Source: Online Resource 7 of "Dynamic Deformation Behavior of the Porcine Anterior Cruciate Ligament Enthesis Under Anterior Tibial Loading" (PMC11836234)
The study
The authors load knee joints from 6-month-old pigs with a 6-axis robotic system, record the motion of the intact joint, then cut away part of the bone and ligament to expose a cross section of the anterior cruciate ligament (ACL) attachment site (enthesis). They film it while the robot replays the intact motion.

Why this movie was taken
It is one of eight films of ACL entheses under 0 to 200 N of anterior tibial force. The file has no individual caption; from file order and appearance it is probably the enlarged view of the tibial enthesis of the anteromedial bundle, at full extension, but which bundle and bone is not certain. The tissue is dead, unstained and seen by digital microscope, in a single panel, with the section cut parallel to the ligament fibres. Playback is about 5x real speed; the original loading rate was 0.2 mm/s. No clock or scale bar is printed.

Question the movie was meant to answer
How do the ligament fibres, and their orientation relative to the ligament-bone boundary, behave near the attachment as anterior tibial load increases?

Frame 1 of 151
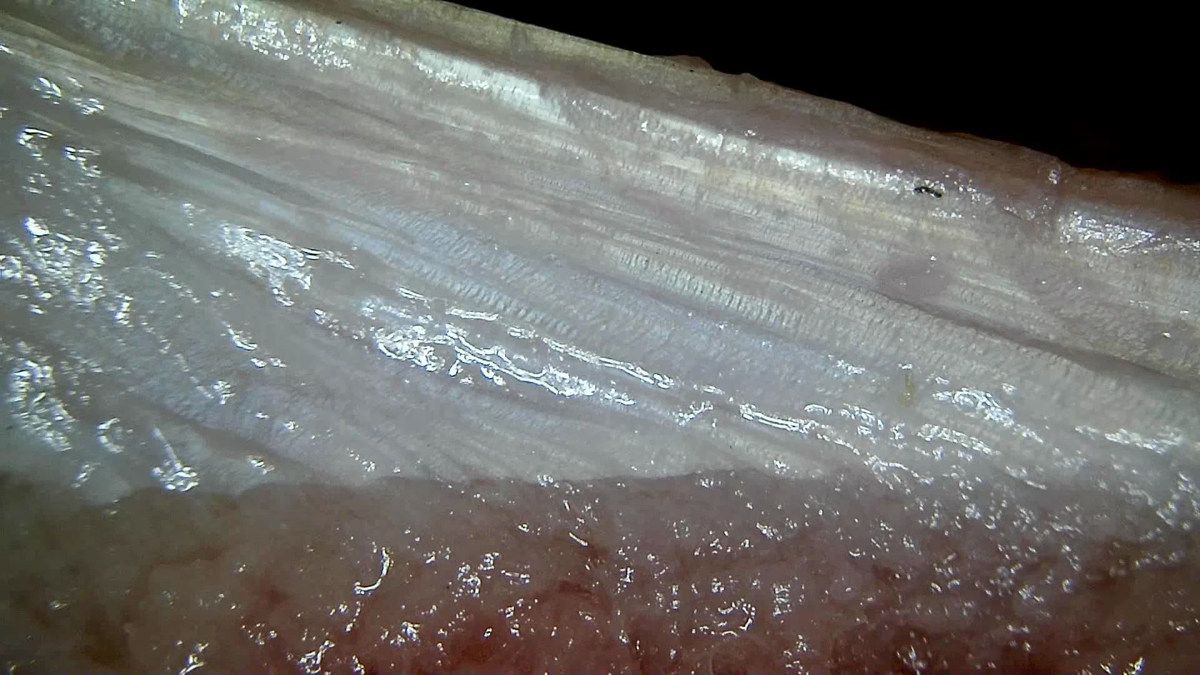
The anterior cruciate ligament is fixing itself to bone here, at an enthesis probably belonging to the tibial end of the anteromedial bundle. Its fascicles, parallel bundles of type I collagen laid down by fibroblasts, slope down to meet the bone at a shallow angle, the deeper ones first. The reddish tissue beneath is porous bone, its colour probably from blood and marrow. In other ACL entheses, fibres pass through uncalcified then calcified fibrocartilage, a graded zone that spreads stress between compliant ligament and stiff bone; the pale band along the boundary may include it, but unstained tissue cannot prove this.

In a living knee this attachment helps stop the tibia sliding forward. The tissue is dead, so any response will be passive mechanics of collagen, matrix and water, with no cellular remodelling. The robot is about to draw the tibia forward, testing which fibres take up load and whether they change angle at the bone.

For now the ligament looks slack or nearly so. Many fascicles carry fine, regular cross-bands, most distinct in the middle of the section, which fit collagen crimp, the waviness of unloaded fibres. If so, tension should straighten the fibres and fade the bands, perhaps earlier in some fascicles than in others.

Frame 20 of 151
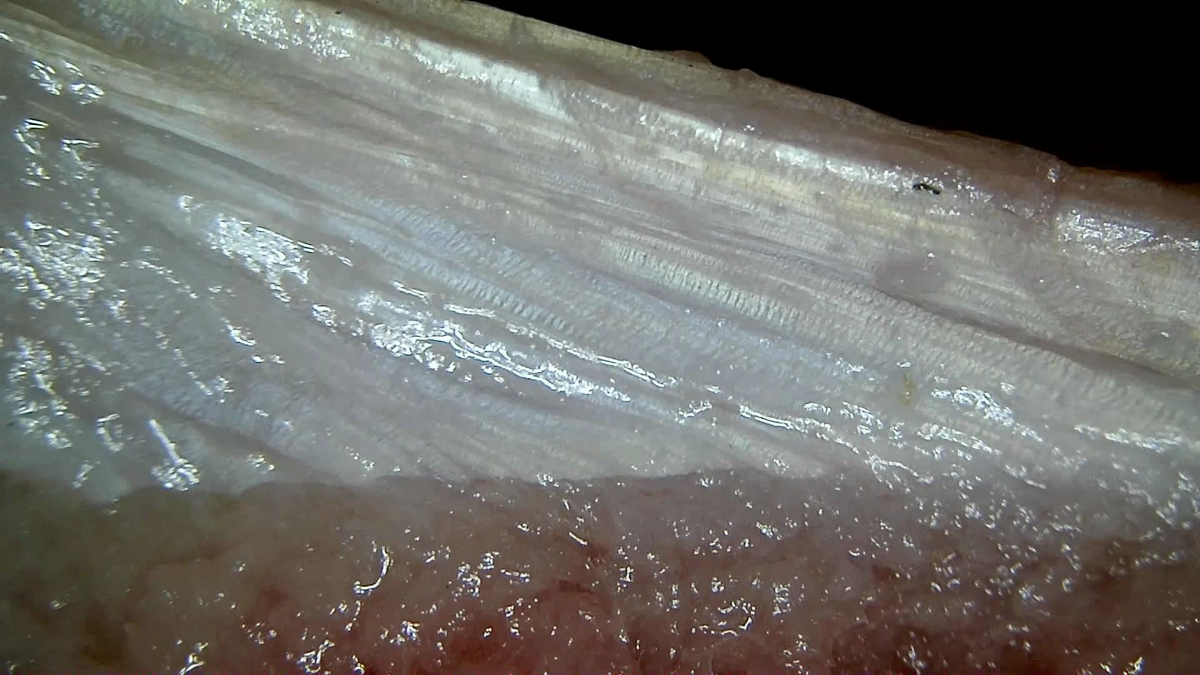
The ligament takes up its first slack by lifting off the bone more than by sliding along it, with little sign yet that its collagen is straightening. The fascicles farthest from their insertion move away from bone several times farther than they move along their own length; those near the insertion lift far less, and the bone hardly moves. Because the lift grows with distance from the anchorage, the fibres within the ligament turn about half a degree steeper to the bone. That gradient is what a compliant tissue being pulled out of a sagging, slack path should show, and it argues against the whole specimen drifting.

The cross-bands remain clear in the middle and deep-middle fascicles, so if they are crimp, those fibres are still wavy. That fits the toe region known from other ligaments, where early stretch unbends crimp at low force before stretching collagen itself. Shear between fascicles and sliding in the hydrated matrix probably contribute. Right at the boundary the fibre angle has not visibly changed.

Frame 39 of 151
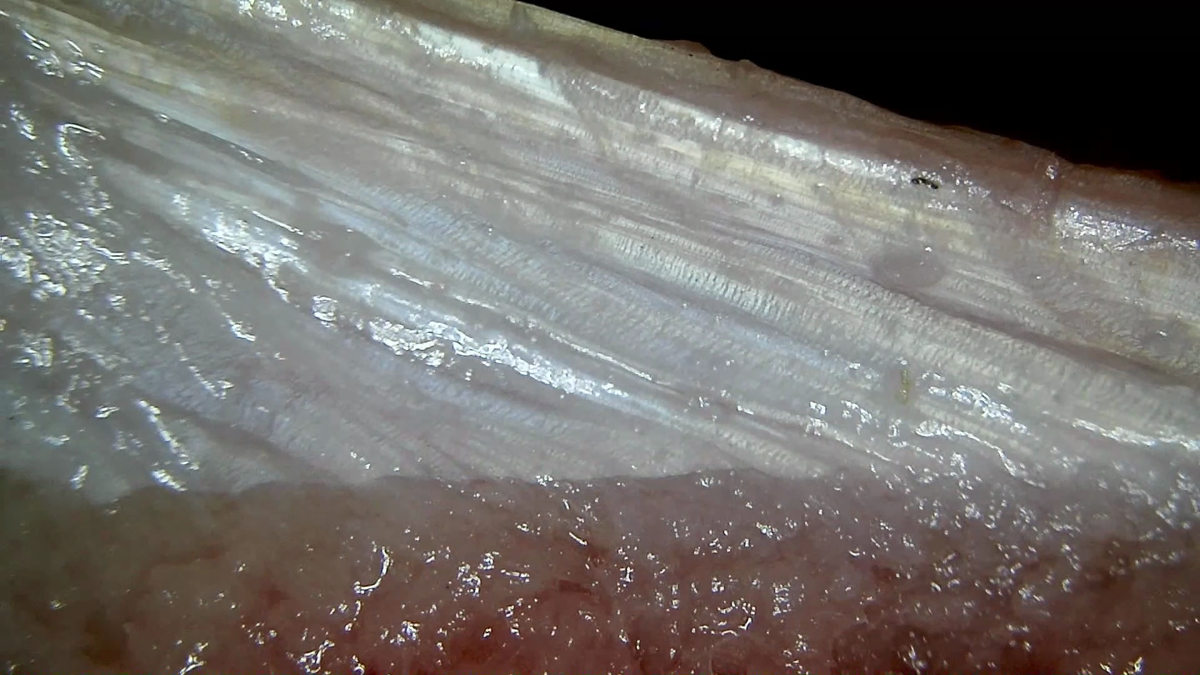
The ligament is lifting off the bone faster and recruiting its fascicles unevenly, the deep-middle part first. Along those deeper fascicles, ridges and grooves become straighter and the wet surface's broken glints draw out into lines along the fibres. Their cross-bands lose nearly half their contrast, while the bright fascicle above keeps almost all of its own and the bone surface looks unchanged, so a general loss of image detail does not explain it. If the bands are crimp, some collagen is nearing straight while other fibres are still wavy; surface tilt or a redistributed water film could also weaken them.

The far fascicles rise about twice as much as those near the insertion, and the bone holds still, so fibres throughout the ligament turn roughly one further degree steeper to the bone. This steepening probably reflects sagging fibres being pulled straight between their two attachments. Fascicles differ in slack length and route, so the same tibial displacement should tighten them at different times. Right at the boundary the angle shows no clear change, and the attachment stays intact.

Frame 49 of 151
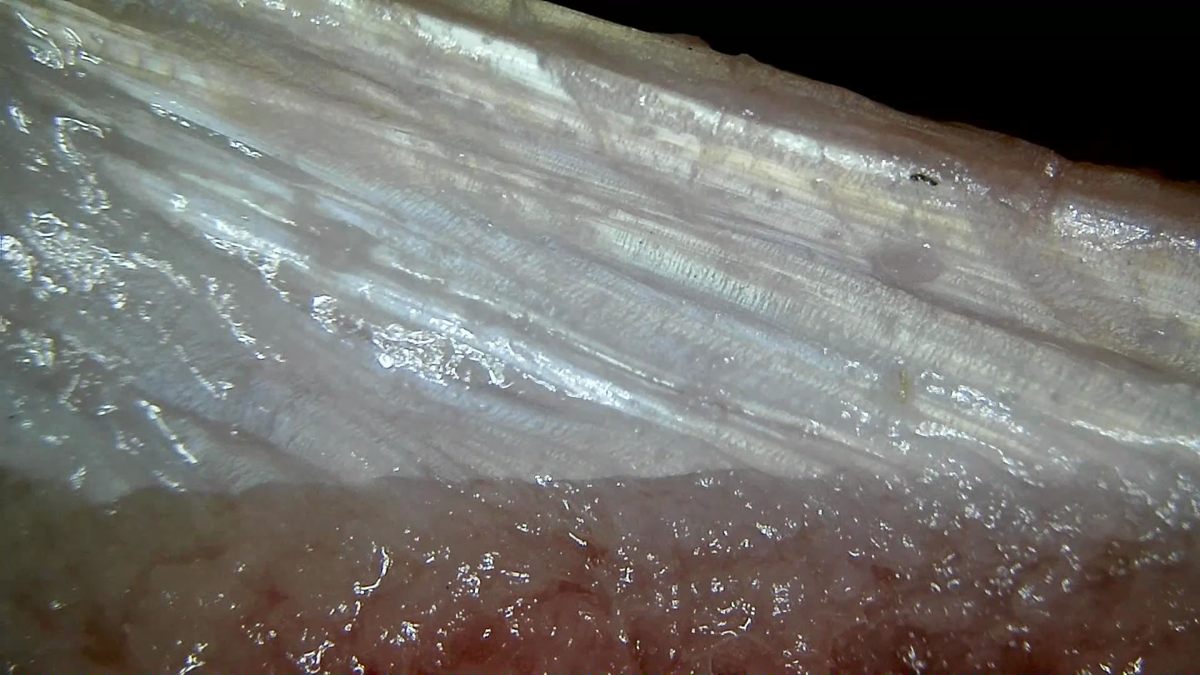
The ligament continues to rise off its bone, and its deep-middle fascicles lose more of their cross-bands. There the bands have become hard to see; those just above soften only a little, and the next bright fascicle keeps clear bands. If these are crimp, recruitment is still incomplete. The change is gradual, with no sudden slip or tear that would suggest failing fibres.

The deep fascicle now shows a smoother streak along its length, while beside it the wet-surface reflections spread toward the bone. This probably reflects a change in surface relief, perhaps as tightening fibres press on the matrix and move water. In the uppermost fascicle farthest from the insertion, faint coarse partitions now cross the fibres where the surface was smooth at the start, so these are not the original fine bands.

The far part keeps lifting more than the part near the insertion while the bone stays still. Since the first frame the fibres within the ligament have therefore turned about 2° steeper, and the free edge matches this. Right at the attachment any change of angle remains too small to see.

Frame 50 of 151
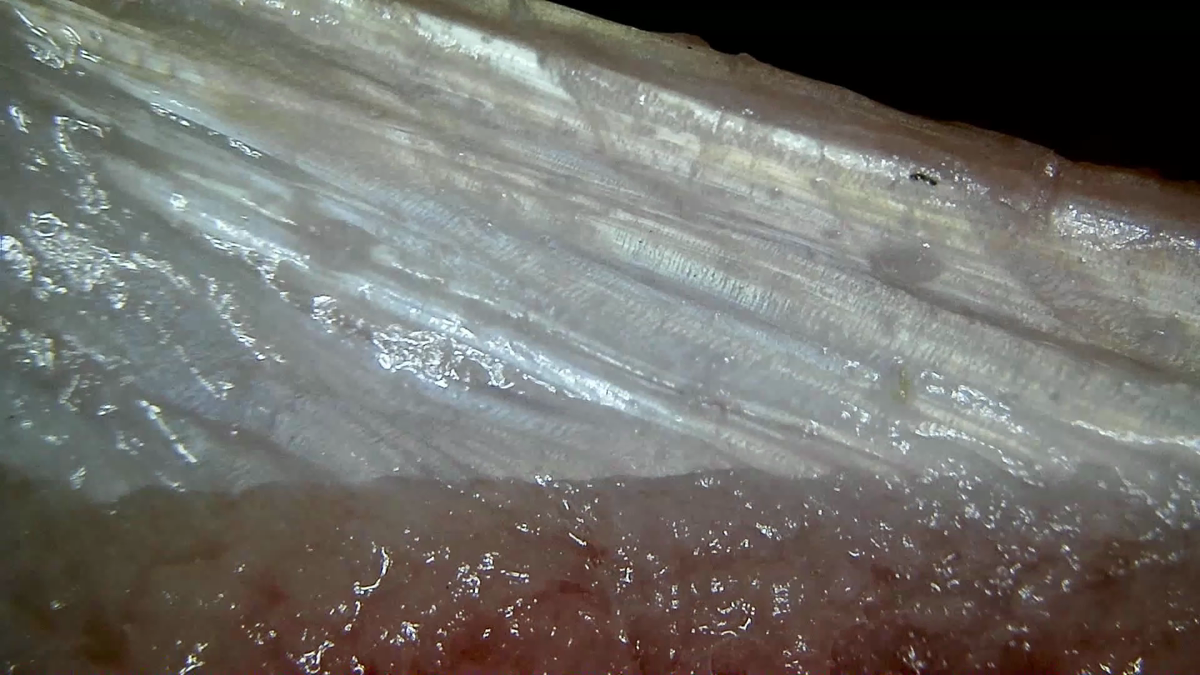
The ligament does not visibly deform over this single-frame step. Its fascicles, free upper edge and bone boundary keep their positions apart from the same tiny lift seen in the frames before, as expected when a slow pull is sampled over so short an interval, and there is no slip or tear.

The whole picture, bone included, darkens slightly at the same instant. That is an encoding or exposure step, not a change in collagen. The cross-bands do not sharpen with it: they stay faint in the deep-middle fascicles and clear in the bright fascicle above, on both sides of the step.

The loss of bands in the deep-middle fascicles is therefore not produced by image coding at this point, and the uneven straightening read so far still stands. The bands remaining above suggest, if they are crimp, that much of that collagen is still wavy and the ligament is partly in its low-stiffness toe region.

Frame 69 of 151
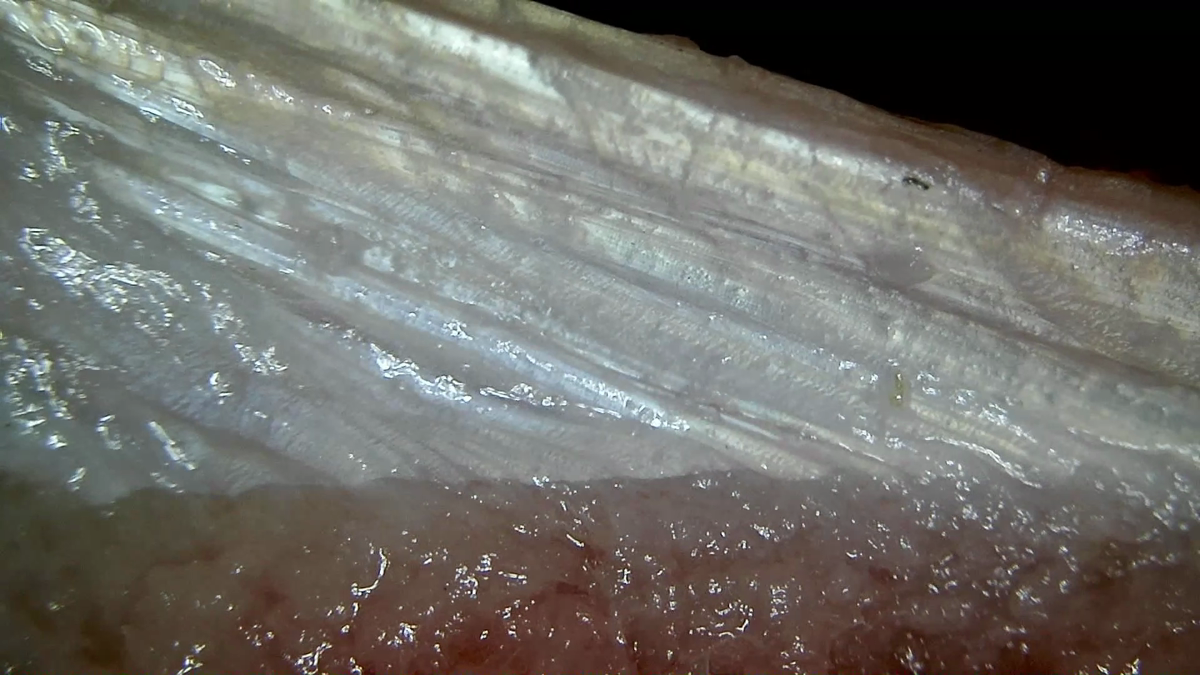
The ligament stops lifting off the bone and begins to settle back toward it, while its upper layers slide along their fibres. The lift peaks a few frames into this interval and then reverses. The bone has also started to move, slowly, in the direction in which the ligament is drawn; the small mark in the lower fascicles moves only a little more than bone, but the dark mark near the free edge moves about twice as far as the lower one. The layers are therefore beginning to shear. Both marks settle by similar amounts, so the layers between them have not yet narrowed. The bone's motion may be the robot carrying it.

A dark speck far along the deeper fascicles slides farther than the lower mark, lengthening the fibre path between them by roughly 0.4%, and that path lies slightly shallower.

The bright middle fascicle loses its cross-bands along much of its length, replaced in places by small bright beads, while fine bands persist below it. If the bands are crimp, straightening has spread upward; the beads may be surface water. In the far upper fascicle, coarse cross-folds become distinct. The angle at the boundary itself shows no clear change, and nothing tears.

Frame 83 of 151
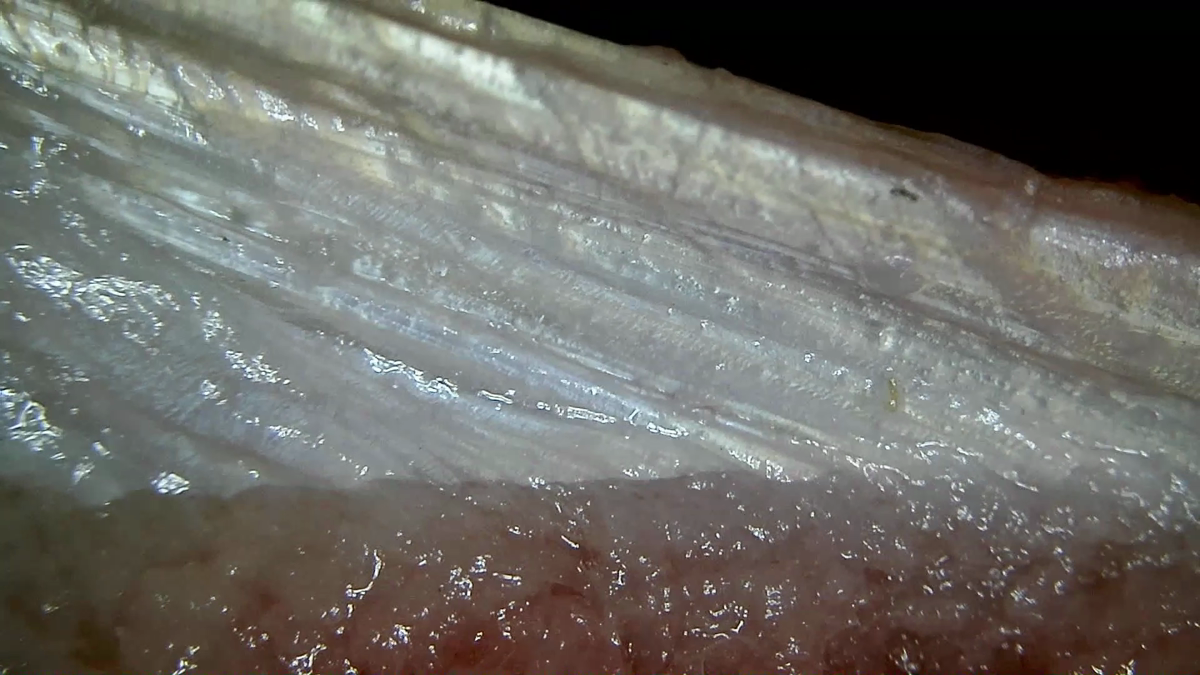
The ligament is being pressed lower over its attachment while its superficial layers shear past its deep ones. Bone and ligament now travel together: the bone moves almost as far along the fibres as the small mark in the lower fascicles, so that mark barely slides relative to bone. The free-edge mark moves about twice as far as either, which is real sliding of the upper layers.

The free-edge mark also descends about twice as much as the lower mark, so the tissue between them closes by about 3%, the first clear narrowing. Collagen packing and water displacement could do this; tilt out of the section could look similar. Along the deeper fascicles, the path from the far speck to the lower mark lengthens by about 0.5% and turns roughly 0.7° shallower relative to bone, reversing part of the earlier steepening.

Glints along the deep fascicle thin into a more continuous line, consistent with tightening. Bright beads now replace the bands of the bright middle fascicle, while fine bands persist below it, so if these are crimp, recruitment remains incomplete. Coarse cross-folds in the far upper fascicle deepen. They were absent at the start, so they are more likely local folding than crimp awaiting recruitment. No fibres visibly pull away from bone.

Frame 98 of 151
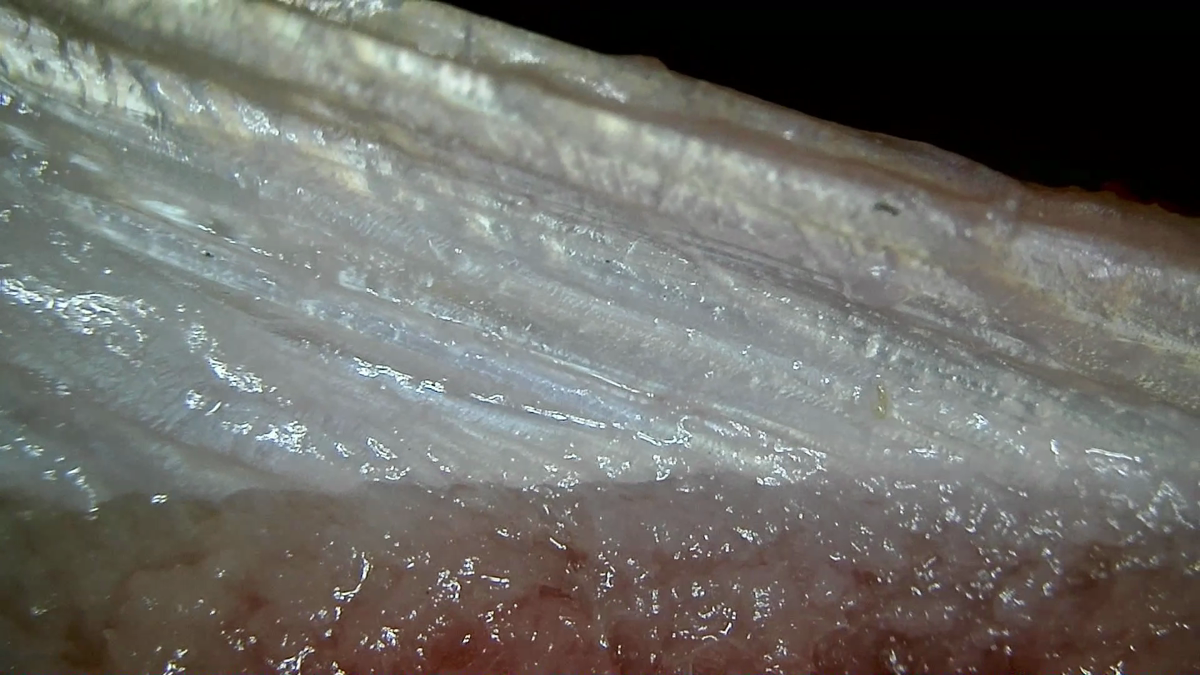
The ligament continues to be pressed toward the bone, steadily and without a slip, while its superficial layers slide past the deep ones. The bone itself moves as far along the fibres as the lower mark does, so most of that mark's motion is shared by the whole specimen, perhaps as the robot carries the bone. The free-edge mark moves half as far again and sinks about twice as much. The layers between the two marks therefore shear and close by a further 4%; collagen packing and water displacement probably contribute, although out-of-section tilt could mimic some of this.

The dark speck far along the deeper fascicles outruns the lower mark, so the tissue between them lengthens by about 0.3% and lies roughly 0.6° shallower relative to bone. Stretch and fibre rotation continue together.

The bright middle fascicle has now lost nearly all its cross-bands and carries a line of beads instead, while bands below it are fainter but present. Between the upper fascicles, a translucent patch that had looked flat gains a bright highlight and a raised lower rim, a sign that surface relief is changing. The attachment stays intact, with little resolvable angle change right at the boundary.

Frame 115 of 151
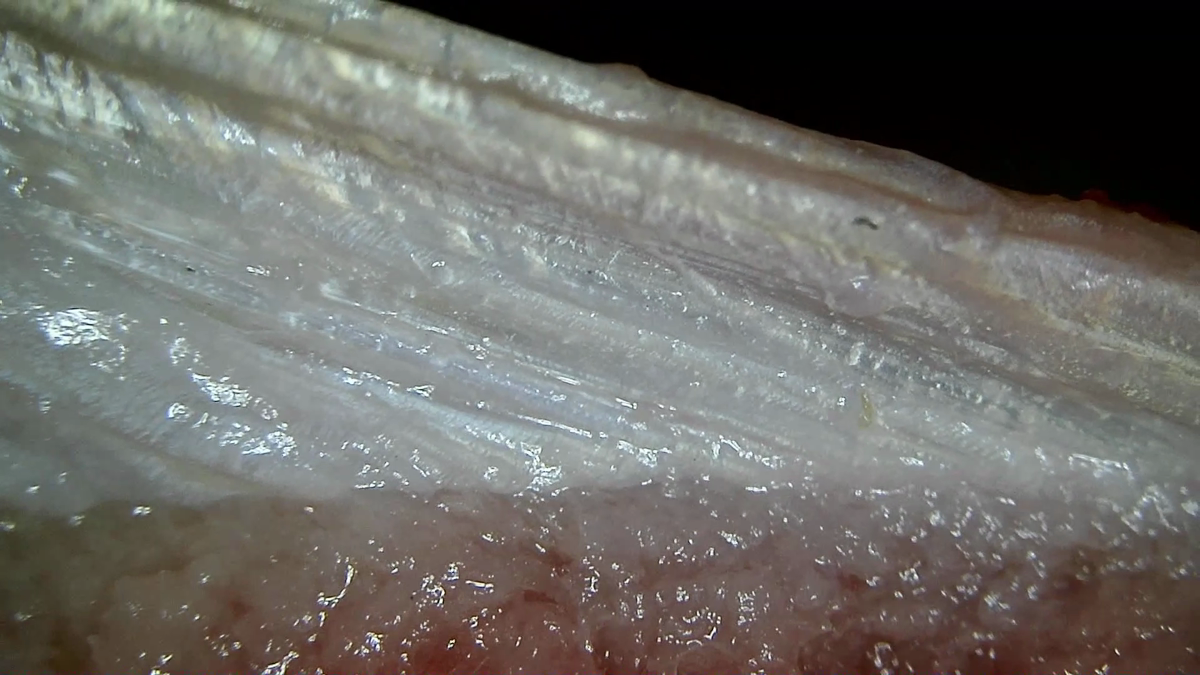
The ligament keeps turning down toward bone, but its stretch is running out. Bone and lower mark move equally far along the fibres, so that motion belongs to the whole specimen; what remains between ligament and bone is mainly approach. The path from the far speck to the lower mark lengthens by only about 0.2% and lies roughly a third of a degree shallower relative to bone. Straightened collagen, being stiff, could behave this way, but fine bands persist in some fascicles below the bright middle one, so if they are crimp, straightening remains incomplete.

The free-edge mark outruns the lower mark by about two-fifths, and the layers between them close by a further 3%, less than in the previous interval, so shear and narrowing continue more weakly.

A wet highlight above the speck fades as reflections along the boundary brighten, and the ligament's lower margin, sharp until now, becomes soft and wet where it meets bone. Tissue or fluid is probably being pressed over the bone edge, and section tilt may be changing, so some apparent rotation may be out of plane. No fibres visibly tear or detach, and the angle at the boundary itself stays unresolved.

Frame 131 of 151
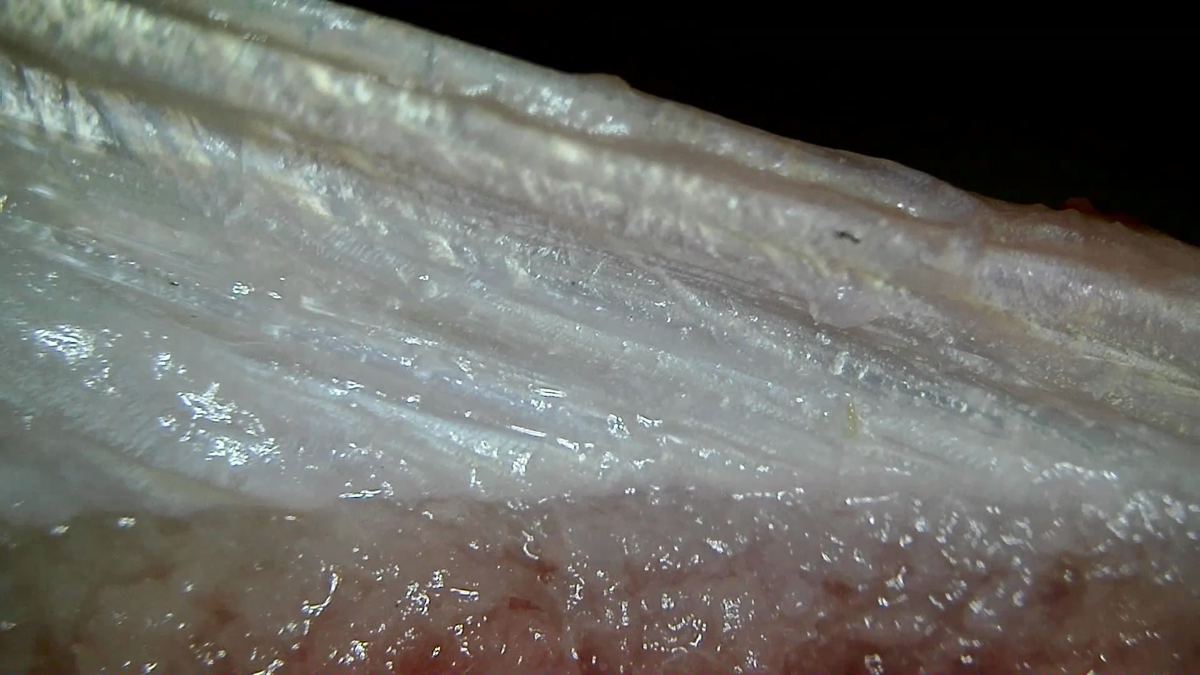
The ligament and its bone travel together along the fibres, with the ligament still sinking slightly toward bone and no resolvable lengthening. The bone moves as far as the lower mark and tips by a fraction of a degree in the same sense as the fibres, so only differences between them count as deformation. The robot probably carries this bone, although drift of the mounting would look the same. The far speck and lower mark move about equally along the fibres, but the speck descends more, so the deep path lies about 0.2° shallower relative to bone.

The free-edge mark sinks about two-fifths more than the lower mark, and the layers between them close by another 2%. Closer collagen packing with water displaced is a plausible cause, but tilt out of the section remains possible.

Fine bands persist in some fascicles below the bright middle one, which fits uneven recruitment late in the pull if they are crimp. The coarse folds in the far upper fascicle stay strong, but they formed during the pull, so they do not show crimp still waiting to straighten. The motion is smooth, with no visible tear or detachment, and the softened margin hides any angle change right at the boundary.

